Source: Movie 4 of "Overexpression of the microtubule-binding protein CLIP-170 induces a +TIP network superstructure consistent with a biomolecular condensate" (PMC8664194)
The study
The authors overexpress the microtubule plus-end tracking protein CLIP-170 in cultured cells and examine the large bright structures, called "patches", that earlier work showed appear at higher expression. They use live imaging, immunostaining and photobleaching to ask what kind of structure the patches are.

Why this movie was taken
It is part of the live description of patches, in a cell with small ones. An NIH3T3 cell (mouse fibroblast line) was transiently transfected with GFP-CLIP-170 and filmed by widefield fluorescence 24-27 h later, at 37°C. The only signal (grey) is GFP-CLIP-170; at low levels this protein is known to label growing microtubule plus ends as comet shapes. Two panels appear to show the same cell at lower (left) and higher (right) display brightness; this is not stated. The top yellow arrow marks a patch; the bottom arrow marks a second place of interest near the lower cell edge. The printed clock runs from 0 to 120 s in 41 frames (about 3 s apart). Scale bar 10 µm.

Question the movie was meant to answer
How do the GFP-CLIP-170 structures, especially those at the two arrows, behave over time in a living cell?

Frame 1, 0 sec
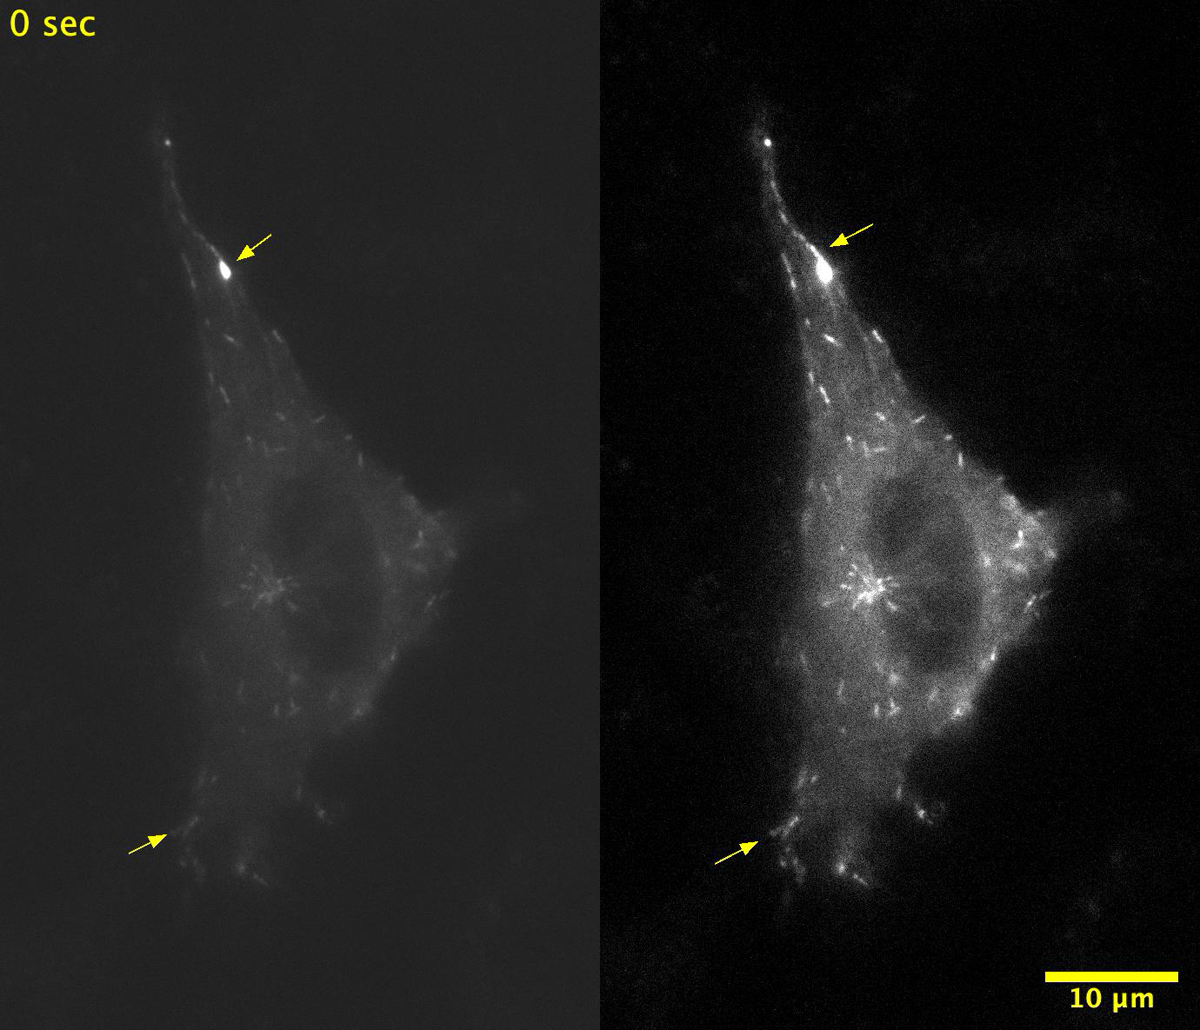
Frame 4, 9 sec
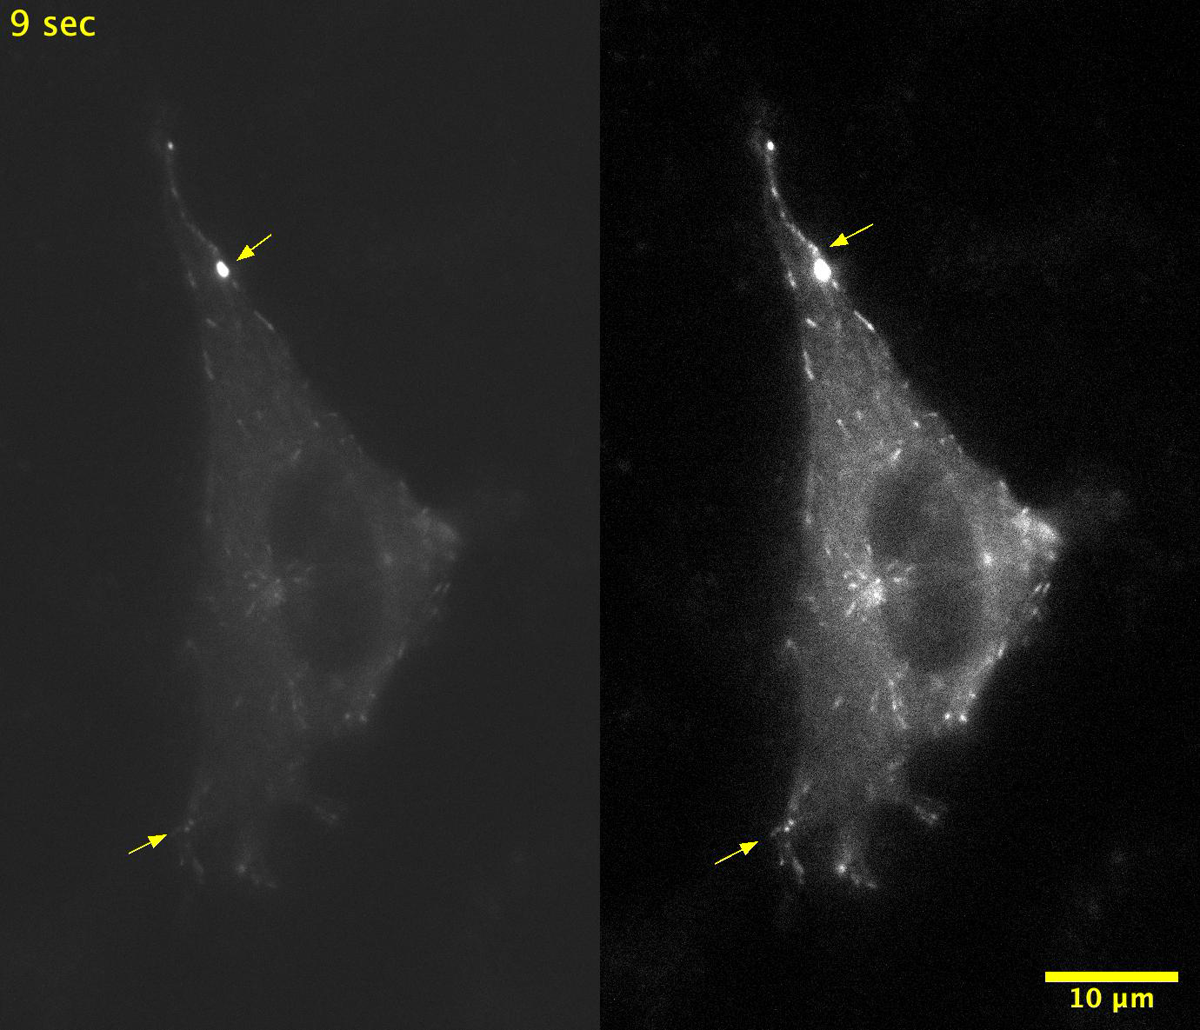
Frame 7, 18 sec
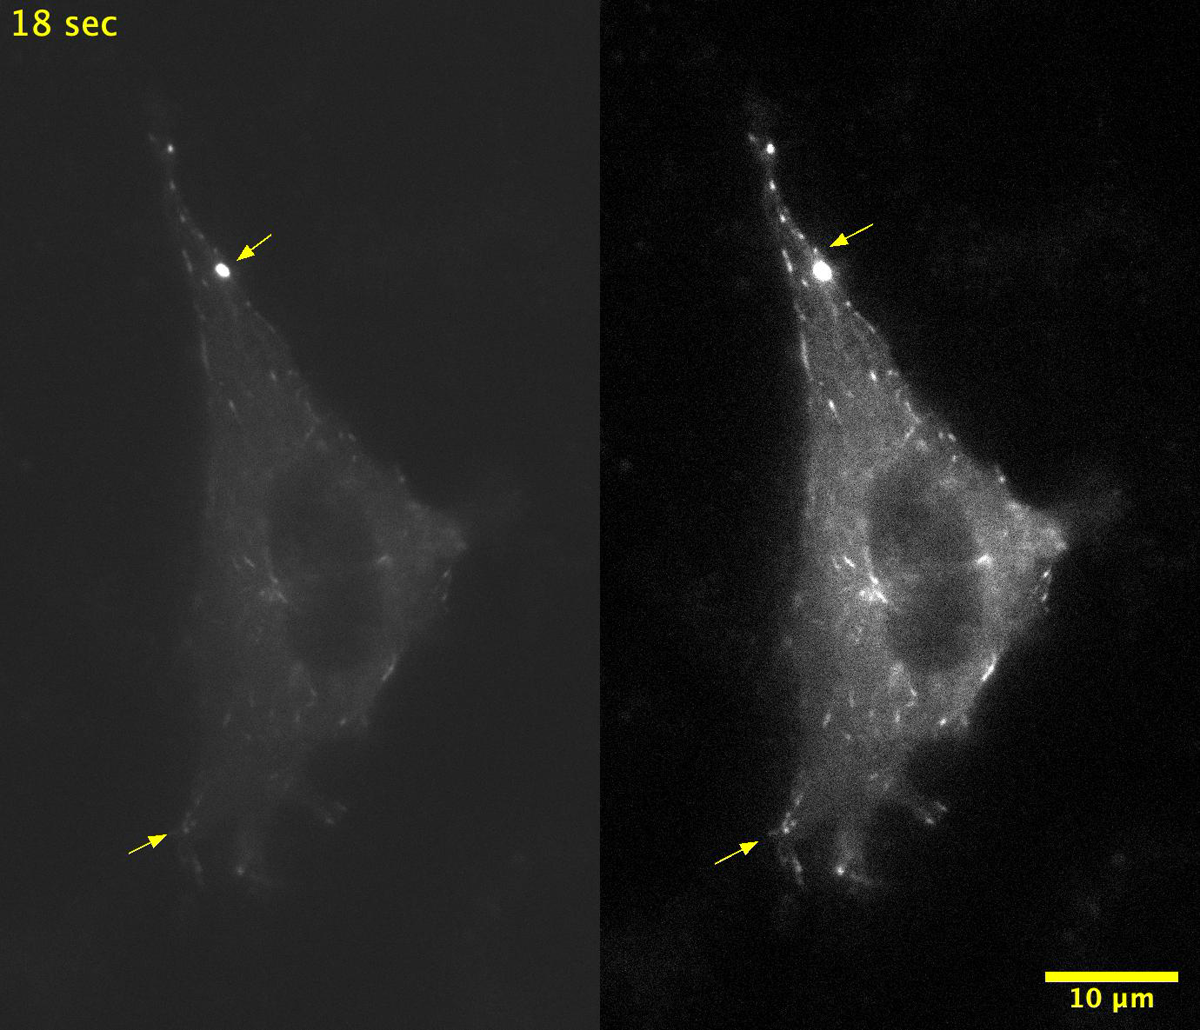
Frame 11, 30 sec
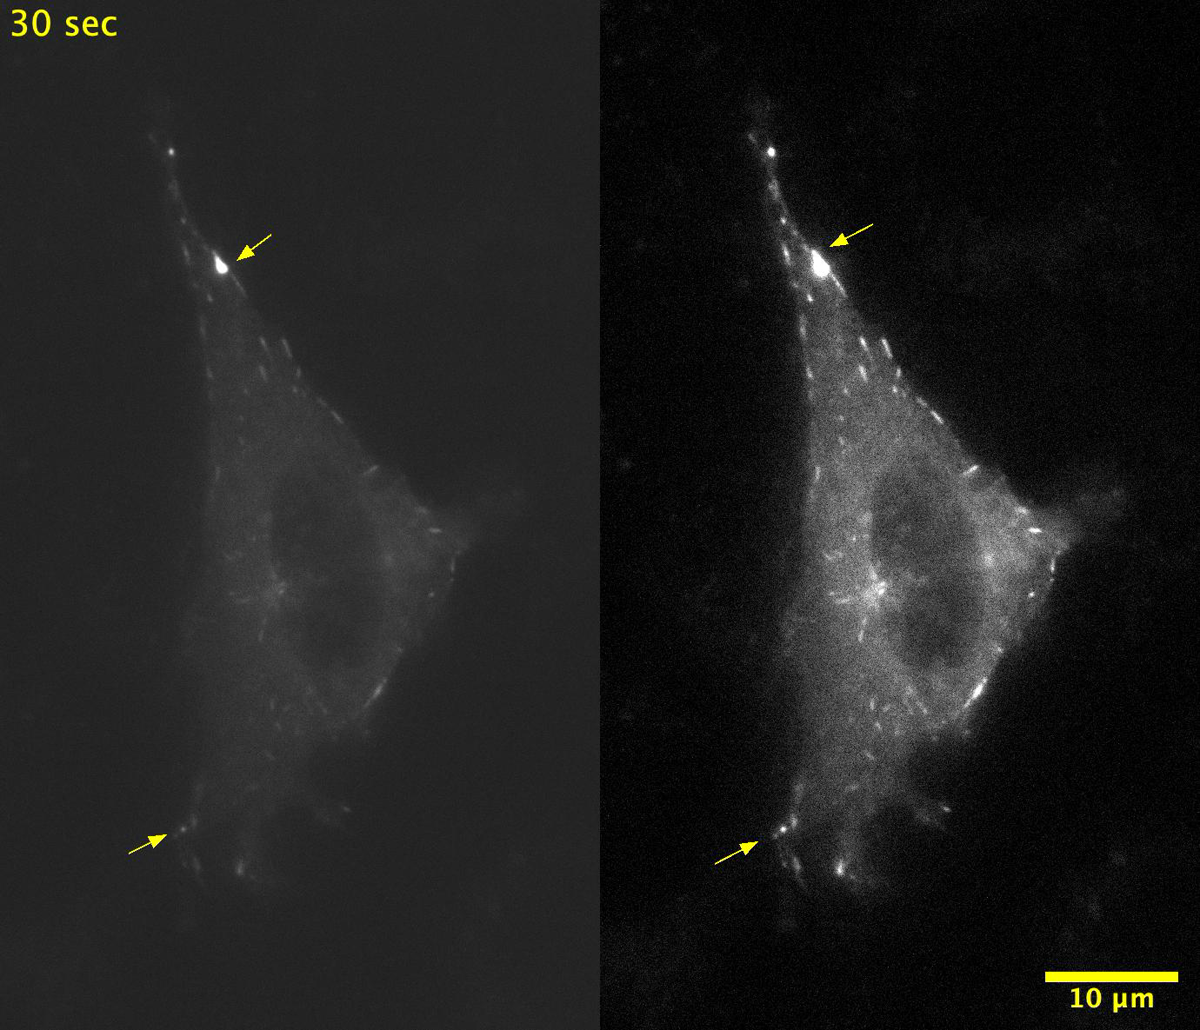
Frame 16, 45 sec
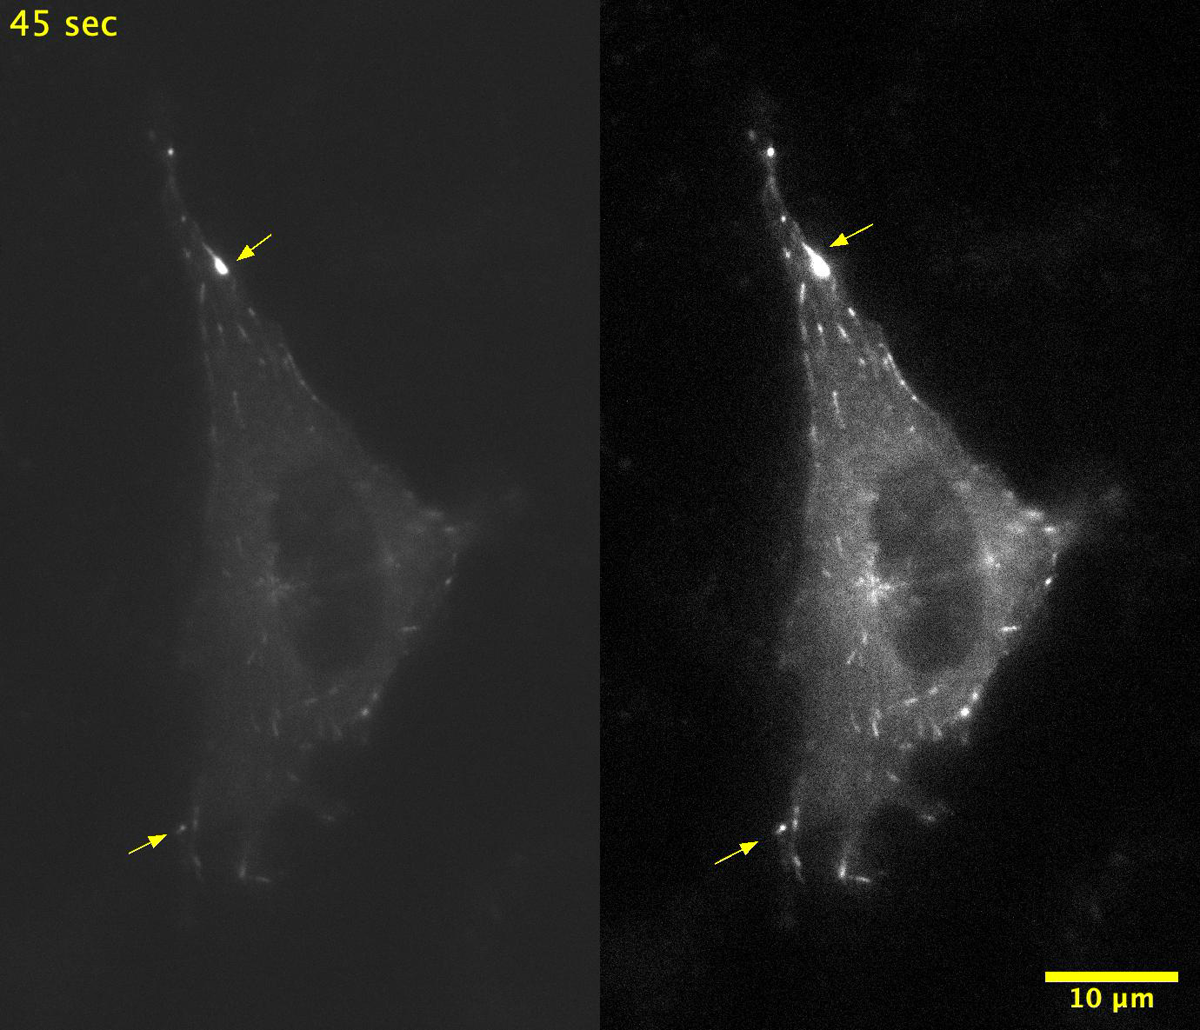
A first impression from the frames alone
A nearly stationary GFP-CLIP-170 patch repeatedly elongates and rounds up again. Seen: the patch stays at the base of the process for 120 s. It changes from a teardrop (0 s) to a rounder body (12-18 s), lengthens (24-45 s), rounds again (51-66 s), lengthens (72-90 s), becomes rod-like (108-111 s) and shortens by 120 s. Earlier notes put its length at about 1.1-1.55 µm with area roughly constant. Established: a plus-end comet advances and exchanges its label within seconds, so it cannot explain a parked body that outlasts many comets. Inference: repeated, reversible shape change suggests a soft or liquid-like body pulled intermittently and then relaxing, rather than a rigid aggregate. Rotation of a non-spherical body and comets overlapping its tip are the main alternatives, and the bright display may hide internal structure.

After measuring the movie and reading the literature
Bright CLIP-170 patch stretches and rounds up again
In one living cell, a bright blob of an overproduced microtubule-tip protein stays nearly in place while it repeatedly stretches and becomes rounder, mostly when a growing microtubule end appears to leave it, which is what the authors already say this arrow shows.

Tests that would settle the cause (half-patch bleaching, 3D, a microtubule channel, live imaging without microtubules) do not exist for this patch. What follows is one patch in one cell.

Overproduced GFP-CLIP-170 forms bright bodies besides riding growing microtubule ends. One sits at the base of a thin process, and it does change shape. It goes between about 1.2 by 0.9 µm and 1.6 by 0.7 µm, never quite round, with outline area varying by 4.5%. Length and width move oppositely at four contours. Noise and blur cannot produce this. About five elongations occur in two minutes, three to seven depending on how strictly peaks are counted. It moves 0.48 µm, similar to the cell's own drift.

Four of five elongations coincide with a bright tail leaving on the process side, and six of seven tail peaks coincide with a long patch. Streaks approach from the cell side and leave towards the process. This suggests plus ends growing through a soft body and drawing it out. Several measurements speak against a full account. The longest shape, at 108 s, had little visible tail. At a higher contour only three of five peaks had a strong tail and the correlation fell from 0.48 to 0.34. Tail light adds some area, and the tail is sampled at the very end that moves. Signal on the cell side, where comets should enter, showed no relation to shape. The core is saturated, so nothing inside it can be followed.

Comets lying over a fixed blob could mimic part of the effect at a low contour, but not the narrowing or the stretch at a high contour. A turning rigid body fits poorly with notched outlines and steady area, but is not excluded without depth information.

In Movie 3, one of five tracked patches clearly stretches, sheds a fragment and rounds up; the others change less or could not be tracked cleanly. No comparable large patch is visible in the frames viewed from Movies 1 and 2; an automatic search failed its control.

Shown: reversible shape change with opposite length and width, often with a departing tail. Inferred: softness and pulling. Untested: liquid rather than elastic gel; FRAP in the paper shows exchange with about 30% immobile protein, which does not decide it.

The paper already states all of this: the legend says this arrow shows 'comets going through and deforming a CLIP-170 patch'. Related yeast droplets relax within seconds in vitro. Only the numbers and the exception are added, so interest is low.

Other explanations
Shares sum to 1 with the 0.65 above.
1) Microtubules or a short bundle sliding or bending inside the patch, without plus-end traction: 0.15. For: 108-111 s rod with little visible tail. Against: 4 of 5 peaks do have a tail. Untested, no tubulin channel.
2) Comets overlapping an unchanged body: 0.1. For: a synthetic comet of 120 grey levels gives aspect ratio 2.0-2.2 at contour 160, and area rises with tail (r 0.42). Against: real comets reach at most 66 (n = 537 detections); at contour 235 even 120 gives at most 1.65 against 2.74 observed; overlap cannot narrow the body to 0.71 µm: the overlays left widths of 0.81-0.87.
3) Rotation of a rigid body: 0.09. For: orientation changes 22-50°, no 3D. Against: notched or bean outlines (solidity 0.93-0.96) and area CV 4.5%. Disfavoured, not excluded.
4) Noise, focus or drift: 0.01.

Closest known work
PMC8664194 (the source; opened in passages and figures): same patch, behaviour and interpretation. Left over: only the numbers, and the note that one of five elongations lacks a visible tail.
PMC9859758 (opened in passages): Bik1, yeast CLIP-170, droplets fuse and relax within seconds in vitro; Kar9 bodies fuse and split in cells. Differs: yeast, no comet stretching a parked body in the passages read.
PMC11782662 (opened in passages): Bik1 condensates; cites CLIP-170 condensates in vitro and in cells. Differs: no stretching by comets in the passages read.
PMC9859754 (searched for deform, wetting and elongat, no match; abstract): fission-yeast +TIP droplets at microtubule ends.
PMC12661437 (abstract only): EB1/EB3 condensates.

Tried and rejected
Noise, blur and drift (rejected). Comet overlay (rejected as full explanation only). Constant-volume test: CV of length × width² 10%, log-log slope -0.49 to -0.86 depending on contour, so volume conservation is unproven. Regular oscillation: autocorrelation falls from 0.65 below zero with no second peak up to 24 s. Integrated intensity unusable (clipping). Automatic search for patches in Movies 1 and 2 failed its own positive control, picking other places in Movie 4 rather than the patch, and a first version returned nothing; the absence there rests on viewing only. Splitting the series (frames 1-34 r = 0.76, 35-41 r = 0.67) was chosen after seeing the data and is not used as evidence. In Movie 3 the 'central' and 'green' tracks were discarded. The first montage of a check was off target.

